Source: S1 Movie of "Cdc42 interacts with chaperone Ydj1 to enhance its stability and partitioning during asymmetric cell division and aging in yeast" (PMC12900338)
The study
The authors use microfluidics-assisted live-cell imaging and genetics in budding yeast to ask how levels of Cdc42, a small GTPase essential for cell polarity, are regulated during cell division and replicative aging (age counted as the number of divisions a mother cell has made).

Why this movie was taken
It is the long-term recording of one wild-type cell ("Cell 1"), followed in a PDMS microfluidic device. Cells express Cdc42-mCherry-SW, a fully functional internal fusion made from the native promoter; red shows where Cdc42 is and how much. The red is overlaid on a grey transmitted-light image. Single panel; inverted widefield microscope, 60x/1.4 NA objective, 27 °C; fluorescence deconvolved. One frame every 20 min, 170 frames, 56 h 20 min in all, played at 8 frames per second. No clock, scale bar or label is visible in the first and last frames, and Cell 1 is not marked there. Other cells may enter the view.

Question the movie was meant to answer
How do the level and location of Cdc42 in a mother cell and its daughters behave over successive divisions?

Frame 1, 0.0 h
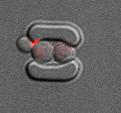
Budding yeast cells grow and divide by choosing one site on their cortex, and Cdc42 marks that site. In its GTP-bound form this small GTPase, anchored to membrane by a lipid tail, gathers into a patch through positive feedback involving its activator Cdc24 and the scaffold Bem1, then directs septins, actin cables and secretory vesicles to build a bud. From other work, Cdc42 concentrates at the presumptive bud site and the growing bud's cortex, and returns to the neck around cytokinesis. Each division also splits the Cdc42 pool between a mother that ages and a daughter that starts young. The trap retains mothers while flow usually removes daughters, so the recording can test whether Cdc42 is shared evenly or builds up in the mother over successive divisions.

Two rounded cells now sit between the PDMS pads, with a smaller cell just outside. Both trapped cells carry weak, diffuse Cdc42-mCherry, while one intense focus lies where the outer cell meets its trapped neighbour, showing strongly polarized Cdc42. The focus could be a neck at division, a small bud, or a new polarity site; one frame cannot separate these, or prove that the outer cell is a daughter. Which cell is Cell 1 is also unsettled.

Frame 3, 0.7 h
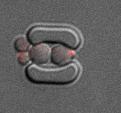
The trapped cell farther from the outside pair breaks symmetry and begins to bud. At the start its Cdc42 was diffuse; within 20 min a broad patch had gathered at its free end, and by 40 min the signal sits in a small, narrow protrusion there. That speed fits positive feedback recruiting Cdc42 from the existing pool, with actin-guided secretion then probably pushing out the bud. The body of the other trapped cell stays diffuse, with no clear patch.

On its outward side, budding appears further along: by 20 min the focus sits on a small body wedged between the outer cell and the trapped cell, and as this body enlarges the focus spreads into a weaker signal that remains brighter than that of the outer cell. This favours the earlier focus being a young bud or bud site rather than a division neck. Because the body grows against the trapped cell's outward end, it is probably that cell's bud, although the outer cell could also own it. Dimming as the bud grows probably reflects spreading over more cortex.

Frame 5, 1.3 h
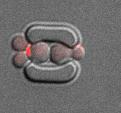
The pear-shaped trapped cell moves from bud emergence into bud growth. Its narrow protrusion swells into a rounded bud outside the trap, while the intense Cdc42 there thins to a weaker signal, strongest along the bud edge beside the pad. The mother body stays dim, so Cdc42 remains enriched in the growing daughter; spreading over new cortex and a switch from tip-directed to more even growth would probably both dilute it.

The other trapped cell was diffuse at 1.0 h, but within 20 min an intense, compact Cdc42 focus appears at its border with the outer pair. It most likely marks this cell's new bud site or small bud. Meanwhile the small outer body grows to nearly its neighbour's size and loses its Cdc42 enrichment, as expected late in bud growth. If that body is this cell's own bud, the focus could instead include Cdc42 returning to the neck at cytokinesis.

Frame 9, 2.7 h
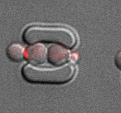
The trapped mother farther from the outer pair completes a cycle: Cdc42 polarizes the bud, disperses, then returns at the neck. Its bud is dim by 1.7 h, as expected late in bud growth. At 2.0 h Cdc42 concentrates at the neck, mainly on the mother's side, and by 2.3 h it extends toward the large daughter. By 2.7 h that daughter is gone, so the two have separated, and a small Cdc42-rich bud occupies the same end. The patch therefore probably included both cytokinetic Cdc42 and the next bud site, with roughly 100 to 120 min between buds.

The other trapped cell's focus at 1.3 h becomes a small bright body that enlarges and fades, favouring a bud site over a division neck. One outer cell is lost by 2.0 h and another by 2.7 h, when an intense focus returns at the contact, either neck or new bud site. This roughly 80 min recurrence suggests that the trapped cell also produced the earlier body.

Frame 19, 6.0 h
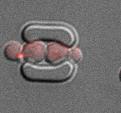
Both trapped cells keep cycling as mothers, each rebuilding a Cdc42 patch at the same end for every division. The mother farther from the outer pair enlarges its bud as Cdc42 fades there by 3.3 h, then concentrates Cdc42 on its side of the neck at 3.7 h. By 4.3 h a new Cdc42-rich bud is wedged between it and the displaced daughter, and the sequence then repeats, leaving another dim, growing bud at 6.0 h. Neck enrichment recurs about every 90 min, so cytokinetic Cdc42 probably passes quickly into the next polarity site. Budding beside the last site resembles the axial pattern of haploids, although the trap also limits where buds can grow.

The other mother's focus returns near 4.3 and 6.0 h, with new bodies growing in between, which strengthens its claim to those buds. Diffuse Cdc42 looks somewhat higher in both mothers by 6.0 h, but also in the outer cell, so mother-specific accumulation is not yet shown.

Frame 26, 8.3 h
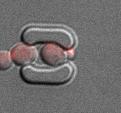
Both mothers complete another division, and the sequence shows the cytokinetic Cdc42 signal leading directly into the next bud. In the mother nearer the outer cell, the focus at 6.0 h is followed by loss of that neighbour and a small bud with Cdc42 on its far side at 6.3 h. The bud enlarges and dims, intense Cdc42 gathers on the mother's side of the neck by 7.0 h and weakens by 7.3 h, and by 7.7 h a new small bud has replaced the departed daughter. This now firmly makes those bodies this mother's own daughters, and the focus at 6.0 h probably a late neck or new bud-site signal.

The other mother concentrates Cdc42 at its neck at 6.7 and 8.0 h, about 80 min apart, each time followed by a bright small bud at the same end. Its diffuse signal peaks near 6.3 to 6.7 h and is lower at 8.3 h, yet still above the level it had with a small bud at 2.7 h. Part of the rise noted at 6.0 h is therefore cycle-related fluctuation, and the rest could be accumulation, adaptation to the chamber or focus.

By 8.3 h the first mother has slid partly out of the trap while Cdc42 gathers near its neck, leaving the second better retained and likelier to be Cell 1.

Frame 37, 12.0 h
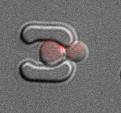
The retained mother, alone in the trap after its partner was lost by 8.7 h, is almost certainly Cell 1. It keeps cycling at roughly 80 to 100 min, moving Cdc42 between bud and neck. The Cdc42-rich bud of 8.3 h is larger and dim by 9.0 h; at 9.3 h a compact focus sits on the mother's pad-side shoulder, just off the neck, and 20 min later a new bright bud has emerged there. That bud fades as Cdc42 gathers on the mother's side of the neck at 10.7 h, and by 11.0 h the large daughter also carries Cdc42 at the contact. By 11.3 h a smaller body with Cdc42 along its far edge marks the next bud, which by 12.0 h is a large daughter about as bright as her mother, whose neck patch is strong again.

Within each cycle the mother's diffuse Cdc42 falls when a bud is strongly polarized (8.7, 11.3 h) and recovers by the neck phase (9.0, 10.7, 12.0 h). This supports cycle-related fluctuation, perhaps because the growing bud draws on a shared pool. After 11 h her signal settles about a quarter lower, possibly through focus, so steady accumulation is not evident. Repeated budding at one end, now without a neighbour blocking the other, favours an axial cue, although trap geometry may still help.

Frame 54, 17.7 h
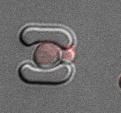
Cell 1 keeps dividing from the same end, reusing the old division site well into its second ten hours in the trap. By 12.3 h its large daughter has been pushed aside, carrying her own focus on a far edge, while a tiny bud already fills the gap on the mother; the mother thus repolarizes first, as haploid mothers often do. Further small buds or bright bud sites appear at 13.7, 14.7, 16.0 and 17.3 h, each after a patch of Cdc42 on or beside the mother's side of the neck (13.0, 14.3, 15.7, 16.7 h). The buds of 14.0 and 17.7 h wear Cdc42 along their outer edge. Cycles therefore last about 60 to 80 min, with no slowing.

At 15.7 and 16.7 h the attached daughter carries only about half to two thirds of the mother's diffuse signal, a clear contrast not present at 12.0 or 14.3 h. The mother may retain more Cdc42, though the daughter's thinner body or focus could contribute. The mother's own diffuse level is about a quarter lower than between 6 and 12 h, so she is not accumulating Cdc42 progressively at this age.

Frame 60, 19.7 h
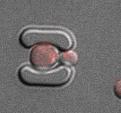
Cell 1 runs through one full division and most of the next with no sign of slowing: equivalent stages (capped bud at 17.7 and 19.0 h, mother-side patch at 18.3 and 19.7 h) recur about every 80 min. The bud loses its Cdc42 cap within 20 min and is large and dim by 18.0 h, consistent with polarized delivery giving way to more even growth. The mother then builds a patch at the neck by 18.3 h, and by 18.7 h that daughter is gone and a tiny, Cdc42-rich bud occupies the same end, so the patch again leads quickly into the next bud.

The second bud repeats the sequence, dimming at 19.3 h as Cdc42 gathers in the mother. At 19.7 h the daughter also carries a weaker patch facing the neck, as expected around cytokinesis, whereas at 18.3 h only the mother showed one. This fits both cells recruiting Cdc42 to the division site, with the mother probably repolarizing first. Her diffuse signal rises again in the neck phase, still explicable by the cycle.

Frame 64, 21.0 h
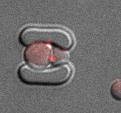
Cell 1 completes another bud cycle, but ends it with two Cdc42 foci flanking a daughter that has not left. The previous daughter is gone by 20.0 h and a small bud rich in Cdc42 fills the same end. By 20.3 h the signal spreads along its outer edge, and by 20.7 h the bud is dim while the mother rebuilds a patch at the neck, about 60 min after the last one, so cycling is not slowing.

At 21.0 h that patch has given way to one focus at the mother-daughter contact and another on the mother's cortex beside the pad. They sit too far apart to be two edges of one neck. The pad-side focus is probably the next bud site, and the contact focus residual cytokinetic Cdc42 or the daughter's own site. Two competing sites in the mother are possible but less likely, because in other work wild-type cells resolve such competition within 1 to 2 min [PMC4728132], which a 20 min interval would seldom catch.

The daughter is now about a third as bright as her mother, the clearest contrast yet and consistent with unequal retention, although a thinner cell also gives less widefield signal.

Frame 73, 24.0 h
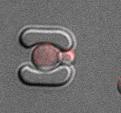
Cell 1 turns the pad-side focus into her next bud and keeps making one bud per cycle. By 21.3 h a small, Cdc42-rich body sits beside the pad, among the cells crowding her budding end, and the separate focus at the lower contact is gone. The pad-side site was therefore probably the new bud site and the lower focus left over from division, although the crowding leaves it unclear whether the displaced daughter was also budding.

By 22.0 h a dim daughter is attached and the mother has a broad, intense Cdc42 patch facing it. A capped bud follows at 22.7 h, loses its enrichment as it enlarges, and is large and dim by 23.3 h as Cdc42 gathers again around the neck, more diffusely than before. Another capped bud is present at 24.0 h. Equivalent stages thus recur about every 80 min, without slowing.

The 23.3 h daughter is again clearly dimmer than her mother, supporting unequal Cdc42 retention. The mother's own diffuse signal dips at 24.0 h, so it still follows the cycle rather than climbing steadily.

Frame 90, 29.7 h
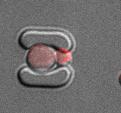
Cell 1 keeps a roughly 80 to 90 min rhythm close to 30 h, with little sign yet of the slowing expected late in replicative life. Her small, Cdc42-rich bud of 25.0 h is a large, dim daughter by 26.0 h. A smaller, capped bud follows at 26.7 h, a newer bright one at 27.7 h and another large, dim daughter at 28.7 h. At 29.0 h she is briefly unbudded, with a compact focus on her pad-side shoulder, and by 29.3 h a Cdc42-rich bud has emerged beside it at the usual end. The old division site probably still guides polarity to a neighbouring site rather than to itself.

The mother's diffuse Cdc42 at 28.7 h is about twice her daughter's. It looks far stronger than at 26.0 h, but that was a brief dip reversed within 20 min, and the level at 26.3 h comes close to it, so the comparison is weak evidence for rising peaks. Averaged over cycles, her signal since 24 h is about 15% above that of the preceding six hours and near its level at 6 to 12 h. It falls again by 29.7 h, when the next bud is unusually rich in Cdc42 along its pad-side and outer edges, so Cdc42 still polarizes strongly into buds.

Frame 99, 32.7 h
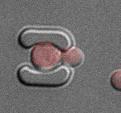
Cell 1 finishes two more buds and starts a third from the same end, still on a rhythm of about 80 min (small Cdc42-rich buds at 30.7 and 32.0 h). When the bud's Cdc42 cap disperses between 29.7 and 30.0 h, the mother's diffuse signal rises by about half within the same 20 min. That is quick for new synthesis of a fluorescent fusion, so it fits a shared pool moving between polarized membrane and the cell body. By 30.3 h the daughter is gone and an intense focus sits on the unbudded mother's pad-side shoulder, well off the old neck; the next bud emerges from that side 20 min later.

This bud keeps a weaker outer cap at 31.3 h. By 31.7 h it is a large, dim daughter while the mother holds an intense patch reaching into the neck, and 20 min later a new bright bud has replaced that daughter. The following bud is large by 32.7 h, before any neck patch forms, and is about a third dimmer than its mother. The daughters of 30.0 and 31.7 h were about half as bright as their mother, the first without a neck patch, so stage alone does not set the contrast.

At matched capped-bud stages (29.7, 31.0, 32.3 h) the mother's diffuse signal is nearly constant, giving no sign of a rising baseline.

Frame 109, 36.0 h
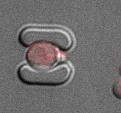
Cell 1 finishes two more divisions and starts another bud at the same end, still cycling about every 80 min: small buds with concentrated Cdc42 appear at 33.3 and 36.0 h, two cycles apart, and capped buds at 33.7 and 35.0 h. The first bud is a large, dim daughter by 34.3 h, when an intense, broad Cdc42 patch fills the mother's side of the neck. The daughter has no matching patch, so the mother probably repolarizes first.

The next bud loses its cap between 35.0 and 35.3 h while the mother's diffuse signal rises, repeating the fast exchange expected of a shared pool. Her body is also rather dim at 34.3 and 35.0 h, which weakens my hint of a rising baseline; retention in each division need not produce a steady climb if synthesis and turnover balance it.

Cells drifting past at 33.3 and 33.7 h carry far more diffuse signal than Cell 1. Their ages are unknown, but Cdc42 level evidently varies between cells, or some fluorescence is nonspecific.

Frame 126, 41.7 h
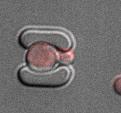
Cell 1 keeps dividing past 40 h, and an unbudded stage is visible between divisions. The small bud of 36.0 h is a large, dim daughter at 37.0 h, and new Cdc42-rich buds follow at 37.3, 38.7, 40.0 and 41.3 h, a strikingly regular 80 min rhythm.

At 38.3 and 39.7 h no bud is attached, and Cdc42 gathers inside the mother's budding end or spreads over her pad-side shoulder next to it. This is probably polarity being established before bud emergence, with the patch not yet focused, and 20 min later each time a small bud with concentrated Cdc42 appears beside it. A sizeable daughter occupies the usual end by 40.7 h and a Cdc42-capped bud again by 41.7 h, so polarization still leads promptly to budding.

The mother far outshines her daughter at 38.0 h, who carries about 40% of her signal, again supporting unequal retention, but her diffuse signal drops once the bud is capped at 41.7 h. Cyclic redistribution still outweighs any clear long-term rise.

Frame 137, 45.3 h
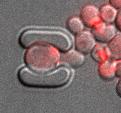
Cell 1 finishes two more divisions past 45 h, again polarizing beside the neck, as at 30.3 and 39.7 h, rather than at it. At 42.3 h the capped bud is gone and a compact focus sits on the unbudded mother's pad-side shoulder. By 42.7 h a small, Cdc42-rich bud emerges along the pad just beside it, and by 43.0 h the capped bud fills the usual end, so the pad probably steers it there as it grows.

That bud is dim 20 min later, an intense patch fills the mother's side of the neck at 43.7 h, and a small, Cdc42-rich bud replaces it by 44.0 h. At 45.0 h, 60 min later as in earlier cycles, the mother carries an intense patch running onto her shoulder and a second, compact focus at the contact with her large daughter; both persist at 45.3 h, the second weaker. The shoulder patch is probably the next bud site and the contact focus cytokinetic Cdc42. Competition between two sites is less likely, since wild-type cells resolve it within 1 to 2 min in other work [PMC4728132].

The daughters carry roughly 70 to 90% of the mother's diffuse signal from 43.3 h, a weaker contrast than at 38.0 h, and the mother's own level does not rise.

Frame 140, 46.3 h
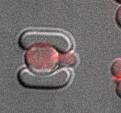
Cell 1 converts her shoulder patch into a single bud, with this cycle slightly longer than usual. By 45.7 h the large daughter has left the budding end, and an intensely Cdc42-rich small bud emerges there along the pad, 100 min after the small bud of 44.0 h rather than 80. The shoulder patch was therefore probably the next polarity site, while the weaker contact focus is gone, as expected of residual cytokinetic Cdc42.

The bud enlarges with Cdc42 capping its outer edge at 46.0 h. By 46.3 h that cap has dispersed and a patch has gathered on the mother's side of the neck, only 40 min after the bud appeared and while it is still smaller than the previous daughter was. Cdc42 may be returning to the neck ahead of cytokinesis, or beginning to polarize again in the mother; no marker here separates the two. The mother's diffuse signal barely changes as the cap disperses, unlike the clear rise at 30.0 h, and she outshines her bud only slightly at this stage.

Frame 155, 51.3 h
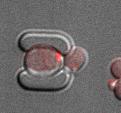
Cell 1 completes about three more divisions, polarizing strongly past 51 h, but now shares Cdc42 more evenly with her daughters. Small, Cdc42-rich buds emerge at 47.3, 49.0 and 50.3 h. With the preceding cycle, that makes three in a row of about 100 min before the interval returns to 80, a modest lengthening that is not sustained.

Many patches lie off the neck. At 46.7 h hers sits toward the pad opposite the usual shoulder, joined at 47.0 h by a separate focus at the neck, and the bud of 47.3 h emerges beside the displaced daughter. At 48.7 and 50.0 h no daughter is attached and Cdc42 fills the same flank of her budding end. At 49.7 h mother and daughter each carry a patch near their contact, and at 51.3 h hers sits on the other shoulder. These are probably new bud sites: in other work the Cdc42 GAP Rga1 blocks polarization within the old division site [PMC7328677].

From 48.0 to 49.7 h, and again at 51.3 h, the large daughters are as bright as their mother or slightly brighter, where earlier ones averaged about 60% of her signal; her own diffuse level is falling by 51.3 h. This argues against a steady climb and suggests that unequal retention weakens late, although these daughters are also large and give a longer light path.

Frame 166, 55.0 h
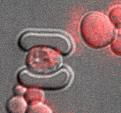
Cell 1 completes one last division, then almost certainly dies after polarizing for a bud that never grows. Her Cdc42-capped bud of 52.0 h is a large daughter by 52.7 h, when intense Cdc42 covers the mother's shoulder and neck. That bud had appeared 80 min after the one before it, so the earlier lengthening to about 100 min did not persist, and her division rhythm held almost to the end.

By 53.0 h the daughter is gone and a compact Cdc42 focus sits on the unbudded mother's shoulder, as in many earlier cycles. Within 20 min a huge round compartment, probably a swollen vacuole, confines most Cdc42 signal to a thin rim and the budding end. The focus, either a bud site or an arrested tiny bud, stays nearly unchanged at 53.7 h. By 54.0 h she has shrunk and turned granular and the focus has lost about a third of its strength; she remains so at 55.0 h, suggesting that membrane and vacuolar integrity failed. Her brighter, mottled signal may now include autofluorescence or degraded fusion protein, so it is poor evidence for late Cdc42 accumulation.

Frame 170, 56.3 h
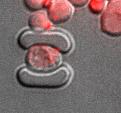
Cell 1 stays dead to the end of the recording. Her outline and granular interior hold still for 80 min, about one of her former cycles, and no bud appears. The signal left on her shoulder is weaker than before death but lingers in every frame. In life her patches usually dispersed or passed into a bud within 20 to 60 min, so this one is probably trapped or aggregated protein rather than active Cdc42 renewing itself.

Cells piled against the outside of the trap provide a living contrast: one gathers Cdc42 at its edge beside the pad by 56.0 h, compact by 56.3 h, so loss of polarity is specific to Cell 1 rather than to the chamber. A much larger neighbour carries diffuse signal without a clear focus; it may be an old mother, but its age is unknown.

Over her life, Cell 1 repeatedly moved Cdc42 between bud and neck and usually outshone her large daughters until about 45 h, consistent with unequal retention that weakens late. Her mean diffuse signal fluctuated without a steady climb, but because her outline grew to more than twice its early area, her total Cdc42 probably rose.

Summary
Cdc42 marks one cortical site, probably by positive feedback from an existing pool, and directs each bud there. Cell 1, trapped from the start and alone by 8.7 h, polarized within 20 min and was budding by 0.7 h. In each cycle Cdc42 capped the small bud (8.3, 24.0, 41.7 h), dispersed as the bud enlarged, gathered mainly on the mother's side of the neck or just beside it, then appeared in a new bud at the same end. She made about 38 buds, typically one every 80 min, with a run of three 100 min cycles between 44.0 and 49.0 h before 80 min returned. The mother herself enlarged to about 2.4 times her early outline area. Two separated foci appeared at 21.0 h and at 45.0 to 45.3 h, probably a new bud site plus Cdc42 left at the neck. Her last large daughter was attached at 52.7 h and gone by 53.0 h, when a shoulder focus formed but produced no growing bud. At 53.3 h a swollen, probably vacuolar compartment filled her; by 54.0 h she was shrunken and granular, almost certainly dead, and stayed so to 56.3 h.

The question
The movie answers this partly. Location is clear: Cdc42 alternates between bud cortex and the mother's side of the neck throughout life. Large daughters are usually dimmer than their mother, at about 60% of her mean signal on average until about 44 h (as low as 32% at 21.0 h), supporting unequal retention. The contrast is variable, absent at 12.0, 14.3 and 19.7 h, and largely lost from 48.0 to 51.3 h; thinner daughters also give a shorter light path. The mother's mean diffuse signal does not climb steadily: it rises over the first 6 h, falls by about a quarter at 12 to 18 h, recovers by 24 to 36 h, stays level, then falls slightly before death. Since she is much larger by then, her total Cdc42 probably about doubles between 8 and 42 h even though concentration changes little. These are intensities from a compressed overlay of one cell; raw integrated data from many cells are needed, and postmortem signal should be excluded.

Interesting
1. The mother's diffuse Cdc42 rises within 20 min of bud caps dispersing (about half at 29.7 to 30.0 h, a fifth at 35.0 to 35.3 h). Averaged over her cycles from 7 h on, it dips by about 8% while the bud is capped and stands about 6% above its mean before the next bud. The bud may temporarily draw down a shared pool. I am fairly confident of the rhythm, less so of the cause; confocal stacks every 2 min, with photobleaching of bud or mother, would test it.

2. Division rhythm shows no sustained slowing before abrupt failure, although aging yeast are usually reported to slow as they approach senescence [PMC9444243]. With the swollen compartment at 53.3 h, this suggests vacuolar or membrane collapse rather than gradual cell-cycle decline. The sequence is fairly certain, its cause is not, and it is one cell. Vacuole membrane, pH and viability reporters across many mothers would show which fails first.

3. Mother-daughter contrast weakens late: at 48.0 to 49.7 h and 51.3 h daughters are as bright as their mother or slightly brighter, and large. The barrier or retention that favours the mother may fail with age, or bigger daughters may simply give more signal. Off-neck patches do not share this timing, since they occur from 9.3 h on (14.3, 21.0, 30.3 h), as expected if the old division site is avoided. Photoconvertible Cdc42 followed through divisions of young and old mothers, with cell volumes, would separate retention from size.

